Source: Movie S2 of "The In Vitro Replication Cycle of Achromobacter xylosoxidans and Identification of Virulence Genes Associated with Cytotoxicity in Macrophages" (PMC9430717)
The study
The authors infect cultured mouse macrophages (J774a.1 line) with A. xylosoxidans strain GN050, a clinical isolate of this opportunistic bacterium, and follow bacteria and host cells over time.

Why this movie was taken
It follows an infection in which bacteria may grow both inside and outside cells. Bacteria (multiplicity of infection 5) were left with the macrophages for 30 min, then gentamicin and polymyxin B, which do not enter host cells, were applied for 30 min to kill bacteria outside. Antibiotic-free medium was then added, apart from chloramphenicol to maintain the bacterial plasmid. Green (FITC channel): bacteria expressing sfGFP from plasmid pDBD2sfGFP. Red (dsRED channel): propidium iodide in the medium, which stains nuclei of damaged host cells. Bright field is left out, so undamaged macrophages are not directly visible. Single panel; images every 15 min for 20 h according to the caption; no clock printed. Scale bar 25 µm.

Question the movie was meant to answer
How do the bacterial signal and the host-cell damage signal each behave over time and relative to one another, and where are the bacteria?

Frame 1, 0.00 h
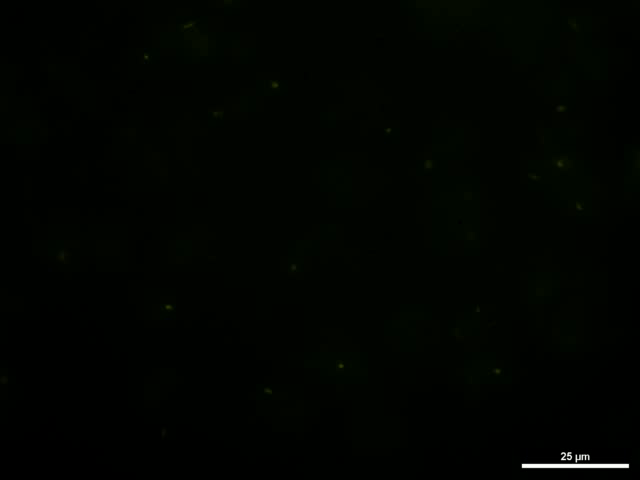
J774a.1 macrophages are professional phagocytes: they engulf bacteria into phagosomes, which normally acidify and fuse with lysosomes to kill and digest the contents. *A. xylosoxidans* is being tested against that pathway. Gentamicin and polymyxin B have just killed most exposed bacteria without reaching those inside cells, so the founders of any later growth should be mainly engulfed survivors. Removing these drugs now also allows any bacteria that escape to multiply in the medium. Two readouts follow the contest: sfGFP reports bacterial mass, and propidium iodide reports host cells whose membranes have failed, because it reaches nuclear DNA only through a leaky membrane.

At the start the bacterial load is low and the host cells appear intact. Roughly twenty sfGFP points, each about the size of one bacterium or a tight pair, lie scattered and well separated, with no clusters to suggest replication yet. No propidium iodide-stained nucleus is evident. Many points sit on or beside faint cell-sized patches, probably macrophage autofluorescence, which fits an intracellular position; without bright field, bacteria stuck to the surface cannot be excluded. Nor does sfGFP prove viability, since the stable protein can persist in a recently killed bacterium. Growth of individual points would settle that.

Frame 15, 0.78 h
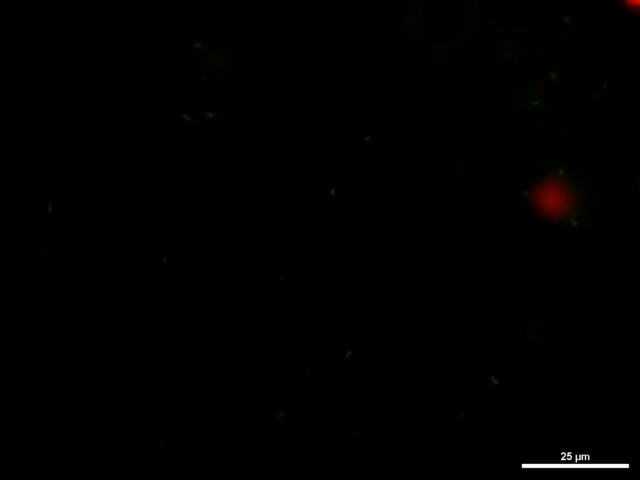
One macrophage, and another at the field's edge, has lost membrane integrity, while the bacteria show no clear net growth. Propidium iodide fills a round nucleus about 10 µm across by the next recorded image and then holds steady. The companion bright-field recording of this field shows the same macrophage smooth-edged in the first image and a granular remnant around a shrunken nucleus in the second, so it probably ruptured within about 15 min. Three sfGFP points that were already there stay beside this nucleus without multiplying. They are probably held in or on the corpse, but so few bacteria make bursting from bacterial overgrowth unlikely. Early toxicity, handling damage or a cell already dying are all possible.

Elsewhere, about twenty sparse bacteria remain. Several shift position, probably carried by crawling macrophages, though free movement is possible. One point resolves into a close pair, compatible with division or two neighbours separating. Host autofluorescence fades, probably through bleaching, so slightly dimmer bacteria need not be dying.

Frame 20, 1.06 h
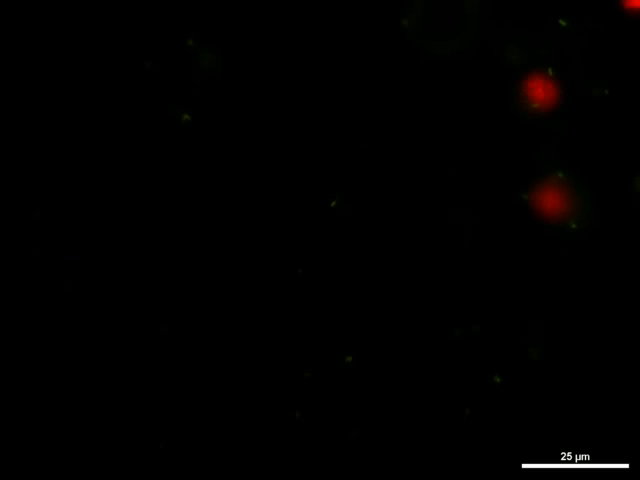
A third macrophage, close to the first dead one, has lost membrane integrity, and this time the failure happened during the recording. Its nucleus shows no propidium iodide at 0.78 h and is strongly stained in the next image, so the membrane went from excluding the dye to freely permeable within about 15 min. That speed suits a lytic death such as pyroptosis, in which gasdermin pores open the membrane. In human macrophages, related *Achromobacter* isolates trigger pyroptosis after uptake through their type III secretion system (PMC7614980), and GN050 is described as causing rapid macrophage lysis (PMC10353400), but the dye cannot identify the pathway here.

Two sfGFP bacteria already lay at this site before the nucleus stained, and two remain, one beside the nucleus and one overlapping it. Damage here therefore came before any visible bacterial expansion, which favours early toxicity or host sensing over bursting from overgrowth, though a bystander death remains possible. The first corpse keeps its three bacteria, still without growth. Elsewhere bacteria stay sparse; one has shifted about 3 µm and a few are no longer visible, through killing, transport or loss of focus.

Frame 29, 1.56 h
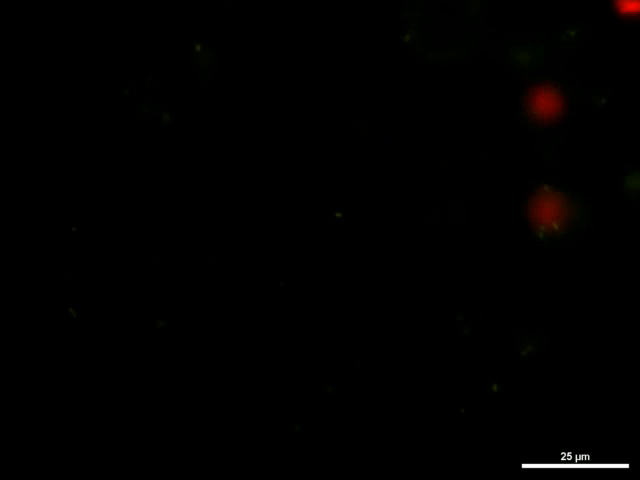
The host-cell damage has paused while the bacteria remain near their starting density: no further macrophage has admitted propidium iodide. The recently permeabilized nucleus stains more dimly and loses its internal texture, which could reflect decaying chromatin or bleaching, but a focus change would do the same.

Around the first corpse, the bacteria are rearranging. Three sfGFP points spaced around the nucleus become two visible, then about four, with most now gathered along one side. One division is possible, but arrival or return to focus explains it equally well. Their changing positions suggest they are loosely attached or mobile within debris rather than firmly held. The companion bright-field recording adds another source: a living macrophage crawls against this side of the corpse during the same half-hour and may bring bacteria or pick them up. The neighbouring corpse no longer shows its two bacteria, which may have detached, left focus or lost signal.

Elsewhere, isolated bacteria appear and vanish without forming clusters, so survivors are probably still in lag or being restrained. Both corpses shift by 2.5–3 µm, further than most other cells (about 1–2 µm), so moving macrophages probably drag or push them; stage drift could account for only part of it.

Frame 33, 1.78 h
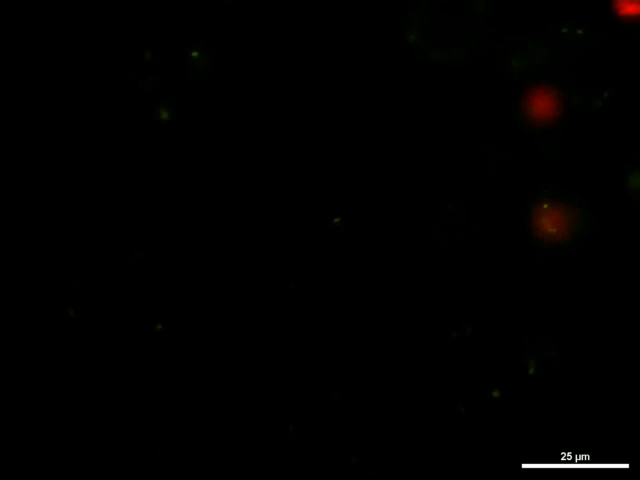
The infection is still in its slow phase: no further macrophage has admitted propidium iodide, and roughly twenty sfGFP bacteria remain scattered without forming a cluster. A few now lie as neighbours. Beside the upper-edge corpse and near the most recently permeabilized one, single points have become pairs a few micrometres apart. A first division is plausible, but arrival or return to focus would look the same, and the isolated bacterium in mid-field is still single.

At the first corpse, bacteria have rearranged again without clear net gain: one sits near the nuclear margin, while the others now overlap the nucleus. This fits loose association or movement within debris, or handling by a neighbour, and weakens the possible division I raised at 1.56 h. Its nucleus also stains more faintly and unevenly, perhaps from chromatin breakdown, although focus could contribute. This corpse has moved about 2.6 µm while its dead neighbour moved less than 1 µm, so stage drift cannot explain the motion. It moves toward the living macrophage that touches it in the companion bright-field recording, so that cell is probably pulling on it.

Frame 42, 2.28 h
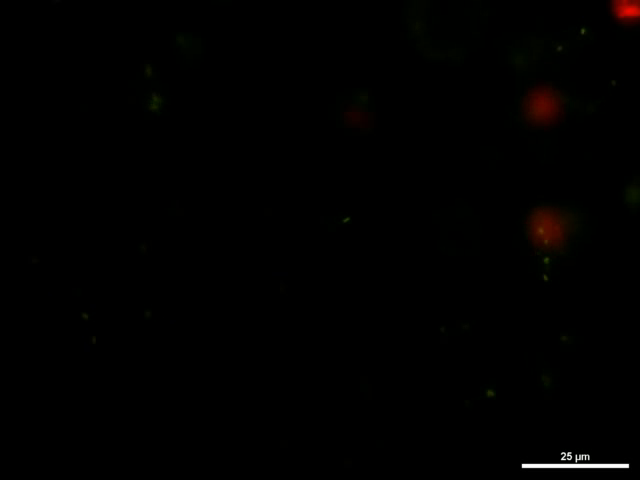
Host damage resumes faintly while the bacteria show their first hints of multiplication. A fourth macrophage nucleus, well away from the earlier corpses, weakly traces with propidium iodide. The companion bright-field recording shows this cell in place throughout and its contents turning granular, so its membrane is starting to leak; a dead cell drifting into focus is unlikely. A compact sfGFP haze about 3 µm wide, faint at 2.06 h, sits at its margin, small enough to be one or two bacteria out of focus rather than autofluorescence. Bacterial overgrowth again looks an unlikely cause.

At the first corpse, bacteria now extend beyond the nuclear area: one lies just outside by 2.11 h, then two lie in a short row reaching about 7 µm away, with two still over the nucleus. The outer ones lie over a living macrophage that the companion recording shows pressed against the corpse, so they may be in or on that cell rather than escaping. One division is possible, as about four are visible instead of three. This nucleus stains strongly and evenly again, so focus, rather than chromatin breakdown, probably explains its earlier dimming.

Across the field, one sfGFP point within a cell-sized haze resolves into a small group, perhaps early intracellular replication or several bacteria sharing a compartment. The isolated mid-field bacterium remains a single rod.

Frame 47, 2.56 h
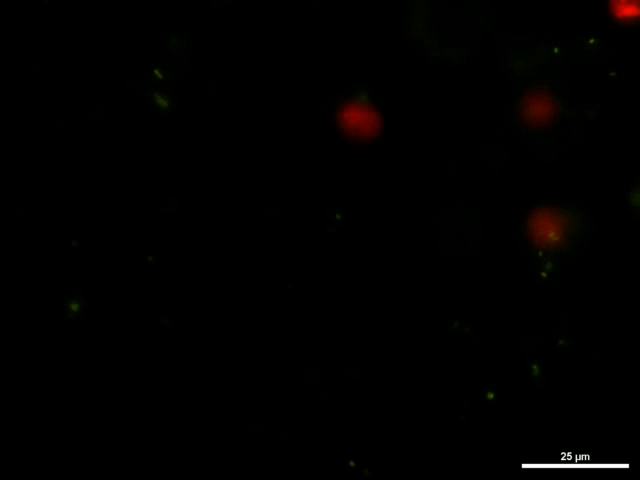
The fourth macrophage has now lost membrane integrity: its nucleus goes from a weak trace to strong propidium iodide staining across about 8–10 µm. Filling in at the same site, with the cell visible in place in the companion bright-field recording, shows a membrane progressing from slight leak to free permeability. The compact sfGFP haze persists at its margin, probably one or a few bacteria out of focus, so bursting from a large bacterial load remains unlikely.

Bacterial numbers look slightly higher around the first corpse. About two or three bacteria overlap its nucleus and three lie just outside, compared with four in total before and three initially. The outer ones lie over the living macrophage pressed against the corpse, so the gain could be division in or on that cell, growth in debris, or transfer and arrival.

Across the field, the small group and its neighbour now appear as elongated rods or end-to-end pairs, compatible with division, but sharper focus contributes. The mid-field bacterium has not multiplied; it looks shorter and dimmer, probably tilted or out of focus.

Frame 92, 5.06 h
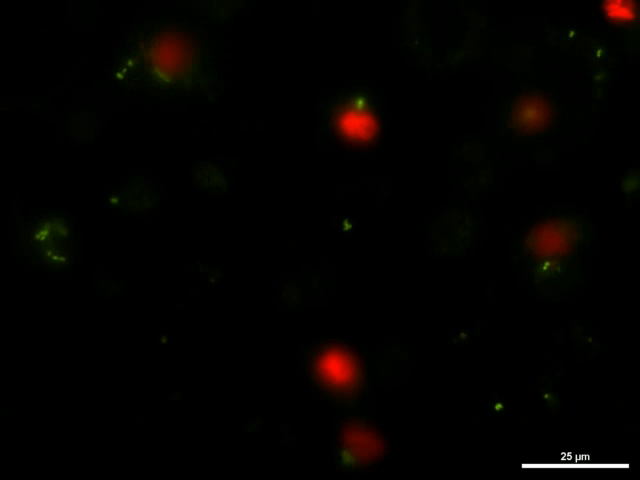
Bacterial multiplication is now clear in places, three more macrophages lose membrane integrity, making seven, and others are dying without admitting the dye. In the companion bright-field recording at least six macrophages have rounded up, shed blebs and condensed their nuclei while still excluding propidium iodide, which suggests apoptosis.

The most loaded cell, at the left, is one of them. It rounds up between 3.28 and 3.78 h, and by 5.06 h roughly six to ten sfGFP bacteria, often in short chains, curve around its condensed nucleus; their signal doubles after 3.78 h. The bacteria are probably intracellular, but this host is already dying rather than healthy. On the fourth corpse, the haze at the nuclear margin becomes a bright focus about 3 µm wide, so bacteria can grow on a ruptured host. The mid-field bacterium, single until now, has become a cluster of about three.

The permeabilizations follow two patterns. One nucleus traces faintly at 3.39 h and stains strongly by 3.78 h with no distinct bacteria there, suggesting toxicity or bystander death. At the upper-left group and the lower edge, bacteria gather or increase inside intact-looking cells first, and nuclei stain only between 4.67 and 5.06 h. Local growth may promote those deaths.

At the first corpse only about two to four bacteria are visible.

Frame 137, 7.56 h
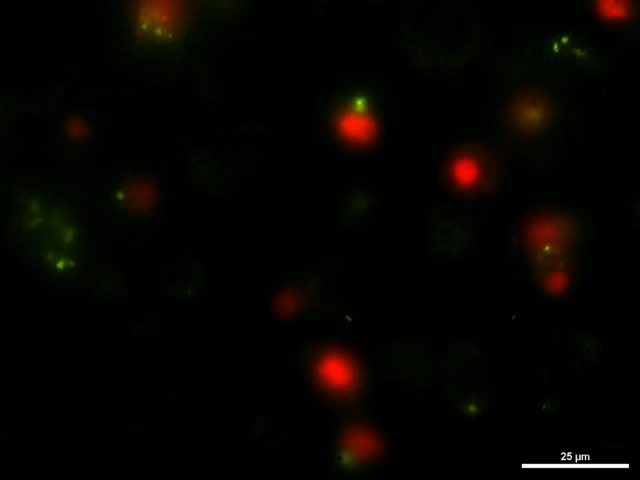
Five more macrophages admit propidium iodide, making twelve, and several are cells that were already dying. In the companion bright-field recording, two left-hand hosts and the central one had blebbed and condensed their nuclei by 5.06 h, two or more hours before staining. The central nucleus fills slowly from 6.33 h and another, holding one persistent sfGFP point, by 7.56 h. This order fits apoptosis followed by secondary rupture. The brightest, right of centre, goes instead from a trace at 6.72 h to strong staining at 7.11 h. Most of the five carry few or no distinct bacteria, so secreted toxin, inflammatory signalling or unseen bacteria could be involved.

Meanwhile, the loaded left cell still excludes the dye, although its bacteria spread from about 10 to nearly 20 µm amid rising haze. The companion recording shows why: its membrane balloons into a clear blister about 20 µm across beside the condensed nucleus, and hazy bacteria enter that space. Its sfGFP signal also nearly doubles, so growth continues in the dying host.

The mid-field cluster loosens and blurs rather than expanding. A second nucleus stains beside the first corpse; it belongs to the macrophage that had lain against it, so some bacteria I assigned to that corpse may have belonged to this neighbour.

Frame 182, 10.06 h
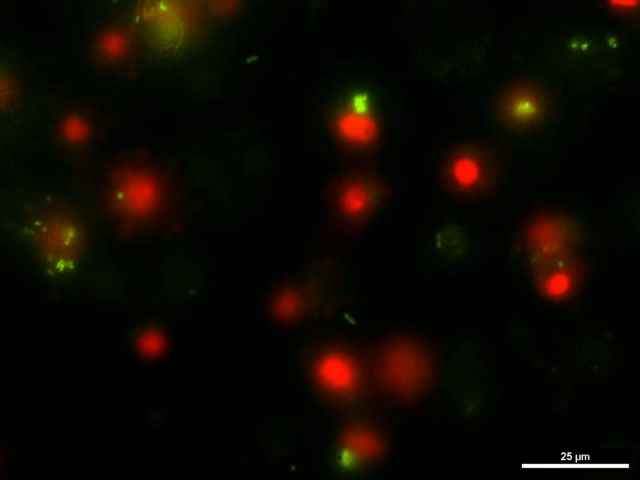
Host membranes fail faster: seven more macrophages admit propidium iodide, making about nineteen, while bacterial growth stays confined to a few sites. The loaded left cell finally becomes permeable. Its nucleus traces by about 8.6 h and strengthens through 10.06 h. In the companion bright-field recording it was already condensed hours earlier, so this is late rupture of a dying cell and does not show that it tolerated its load. The mid-field macrophage traces at about 9.1 h and stains strongly by 9.67 h as its bacterial haze fades, while the lower-left one stains by 8.00 h without distinct bacteria, so visible load still predicts permeability poorly.

The nucleus right of the lower-centre corpse fills slowly from 8.39 h into a broad, diffuse disc. The companion recording shows it condensed within a blistered cell, so defocus, rather than swelling, probably gives the width. One left-hand corpse gains a fringe of stained specks, at least partly the blebs that already surrounded it, now stained, perhaps through RNA.

Bacterial clusters beside the upper-centre and lower-edge corpses enlarge and brighten, and the upper-left corpse brightens with them, suggesting that dead hosts can support growth. A lone rod between cells lengthens into an apparent end-to-end pair, compatible with extracellular division now that gentamicin and polymyxin B are gone.

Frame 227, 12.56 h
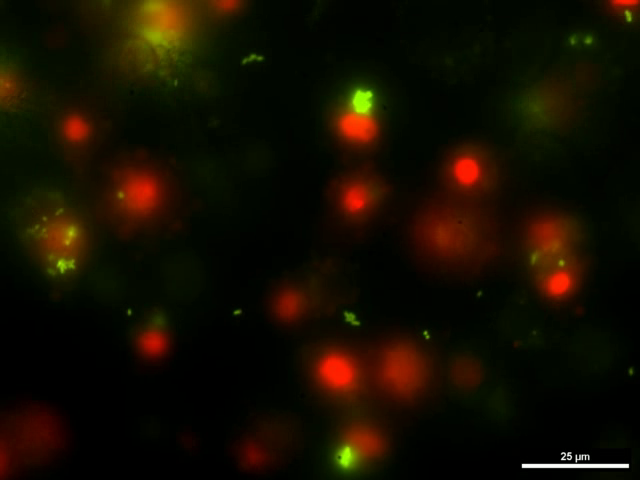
Bacterial growth is now clear outside visible host cells. The lone rod between cells becomes a compact cluster of roughly four to six, and another isolated bacterium, near the upper edge, becomes a chain of about four, so clonal division is much likelier than repeated arrivals. The cluster's area rises about 2.4-fold in 2.5 h, a doubling time near 2 h. In the companion bright-field recording the cluster lies in open space. Microcolonies beside the upper-centre and lower-edge corpses also thicken and brighten, and the haze over the upper-left corpse strengthens. Single bacteria appear in open areas from 11.33 h, probably shed from dead macrophages or settling from the medium.

Host death continues: about four more macrophages admit propidium iodide, making some twenty-three. One of them carried just a rod at its edge; from 11.33 h it stains over more than an hour, reaching a diffuse patch about 20 µm wide. The companion recording shows its nucleus condensing before it stains and staying compact, about 8 µm, so the patch is mostly defocus. One stained upper-left nucleus, by contrast, disappears between 12.0 and 12.6 h, probably by leaving focus or losing its DNA.

The upper-right corpse shifts and blurs repeatedly along with its bacteria, probably loosely attached, so its fading sfGFP need not mean bacterial loss.

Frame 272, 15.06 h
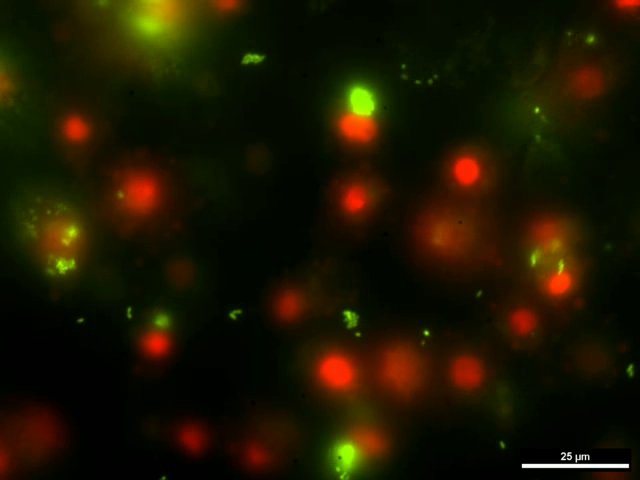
Host death continues, but membranes are now failing slowly. Three more macrophages become clearly propidium iodide-stained: at the upper right, below the right-hand pair of corpses, and between the lower-edge corpses. The weak nucleus right of the lower-centre corpses strengthens steadily over the whole interval. These nuclei take about 1–2.5 h to reach half brightness and longer to plateau, against about 15 min for the third death. In the companion bright-field recording their nuclei had already rounded up and condensed by 12.56 h while excluding the dye, so secondary rupture after apoptosis is the likeliest reason, although dye depletion could contribute. Most carry few or no distinct bacteria.

Bacterial growth continues at most sites. The upper-centre microcolony becomes a dense, bright mass, the upper extracellular chain thickens into a patch, a bright body emerges on the upper-left corpse, and bacteria between the right-hand corpses lengthen into rods or short chains. The left-hand corpse's lower clump grows more slowly, its sfGFP rising about a quarter. Yet a nearby single rod and a close pair gain no clear numbers, so host death does not guarantee rapid growth.

Several bacteria appear together near the upper centre at 13.78 h, then rearrange between images. Arrival is likelier than division. They lie over a flattened, dye-negative macrophage in the companion recording, so they may be on or inside it.

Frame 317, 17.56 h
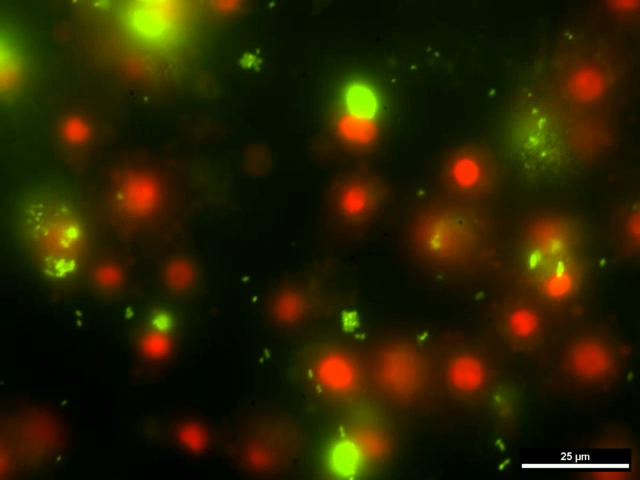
Bacterial growth and spread now proceed alongside continuing, mostly gradual host death. At least five more macrophages become clearly propidium iodide-stained: two at the left, one at the lower right, one at the right edge and one beside the upper-left mass. The two at the left and the lower-right one strengthen over 2 h or more without distinct bacteria on their nuclei. The companion bright-field recording shows all three condensed since at least 10 h, so their staining marks late rupture of cells that died earlier, again with a cause other than local load.

Microcolonies beside the upper-centre and lower-edge corpses become larger, solid masses, the upper-left mass becomes the largest and brightest, and the upper extracellular patch expands. The left-hand corpse's lower clump brightens by about a third. More single bacteria and pairs lie in open areas, while a small cluster left of centre and another at the right edge largely vanish by 17.56 h, probably by detaching or dispersing.

At the upper right, a few bacteria become more than ten bright specks within a haze about 13 µm wide, mostly after 16.33 h. That is too fast for division. In the companion recording a rounded, anucleate cell remnant turns granular here at the same time, so many fine specks are probably its granules; about five brighter rods are probably bacteria. The faint nucleus alongside belongs to a separate blebbed macrophage.

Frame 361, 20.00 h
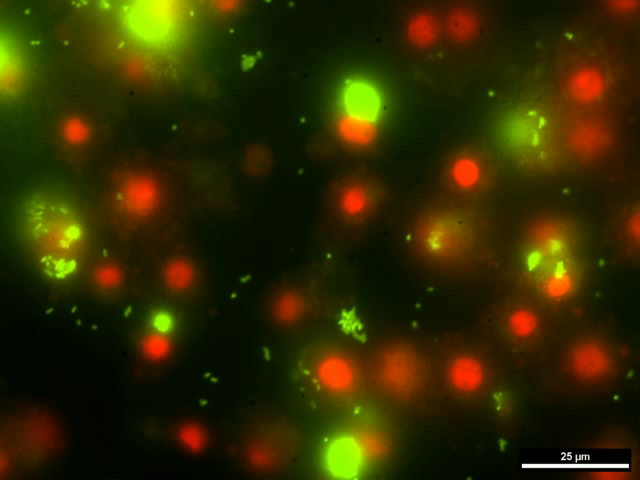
The infection ends with macrophage membranes still failing and bacteria growing on and between the corpses. Two adjacent nuclei near the upper edge take up propidium iodide together, from a trace at about 18.3 h to clear staining by 18.78 h, with only two or three small sfGFP foci nearby. The companion bright-field recording shows both nuclei in one flattened macrophage that was still spread beforehand, so this is a single binucleate cell losing its membrane.

At the upper right, the speckled body shows dark, vacuole-like gaps until 18.39 h. By 18.78 h this texture and most fine specks are gone, while a few bright bacteria remain. The companion recording shows an anucleate remnant flattening and dispersing here, so most fine specks were probably granules. The nucleus alongside stains more strongly, but it lies in a separate blebbed macrophage, so the two changes need not be linked.

Outside host cells, the central microcolony enlarges and loosens, while singles and pairs become commoner, through division and shedding. The masses on the upper-left, upper-centre and lower-edge corpses keep enlarging, and the left-hand corpse's lower clump grows only slightly. Across the movie, the first deaths preceded visible bacterial expansion; later growth accompanied damage but did not predict which macrophage became permeable.

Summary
J774a.1 macrophages engulf *A. xylosoxidans*, and surviving bacteria can multiply in dying hosts, on corpses or, once gentamicin and polymyxin B are removed, in the medium. About twenty scattered sfGFP points were present at 0 h and changed little until about 2.3 h. Three macrophages had admitted propidium iodide by 1.06 h, before visible bacterial expansion.

By 5.06 h a left-hand macrophage held roughly six to ten bacteria while its nucleus still excluded the dye. The companion bright-field recording of this field shows that it had already rounded up and condensed, and it stained only at 8.6–10.06 h. Damaged hosts rose from seven at 5.06 h to about nineteen at 10.06 h and about thirty-five at 20 h. Many later nuclei filled over hours, after blebbing and condensing while still excluding the dye.

By 12.56 h bacteria were also growing between hosts, doubling in about 2 h. By 20 h dense masses lay against several corpses, the largest at the upper left, with looser colonies and many single bacteria in open areas.

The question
The movie answers this partly. Both signals rise, but in different ways. Host damage accumulates cell by cell from the first hour. Bacterial signal stays low through a lag, grows locally by 5.06 h, and is brightest at 20 h. Early damage precedes visible growth (0.78–1.06 h). Later they overlap, yet many bacteria-poor hosts become permeable. Propidium iodide also lags death: the loaded left cell looked dying hours before it stained.

Bacteria are first seen in or on macrophages, then mainly on or in dying hosts and corpses, and clearly between hosts by 12.56 h. In the paper's matching recording with gentamicin and polymyxin B kept on, propidium iodide-positive nuclei reach a similar number (about thirty-four), but few bacteria are visible apart from one large mass beside corpses. So host death does not require bacteria growing in the medium, while most of the late bacterial expansion probably does need the antibiotics removed. That is one field with its own display settings. Without a membrane marker, inside and attached cannot always be separated. Without uninfected controls, death cannot be attributed to bacteria.

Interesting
1. Masses beside the upper-centre and lower-edge corpses become smooth and rounded, whereas the open-area colony stays loose. A vacuole, bleb or corpse remnant may confine the bacteria. The upper-centre nucleus shows no measurable flattening between 5.06 and 20 h, so pressure on it is not shown. Moderately sure; saturation and glare exaggerate smoothness. In human macrophages, *Achromobacter* occupies a LAMP-1-positive late phagosome (PMC7614980). Test with LAMP1 and membrane labels, confocal or electron microscopy.

2. Bacteria can flourish after host failure: the upper-centre host stained at 2.56 h beside one faint focus that became one of the largest masses, and a lower-left nucleus stained by 8.00 h without distinct bacteria but has a compact mass beside it at 20 h. Corpses may supply nutrients or shelter. Fairly sure of the order, unsure of the cause. Test growth on lysed macrophages, or re-add gentamicin after permeabilization.

3. Macrophages seem to die in two ways. Early cells become permeable within about 15 min, which suits pyroptosis. Later cells bleb and condense first, and some take up dye only after ten hours, which suits apoptosis with secondary rupture. Moderately sure of the two courses, unsure of the pathways. Test gasdermin D-deficient macrophages, caspase reporters, bacterial supernatants and uninfected controls under identical imaging.

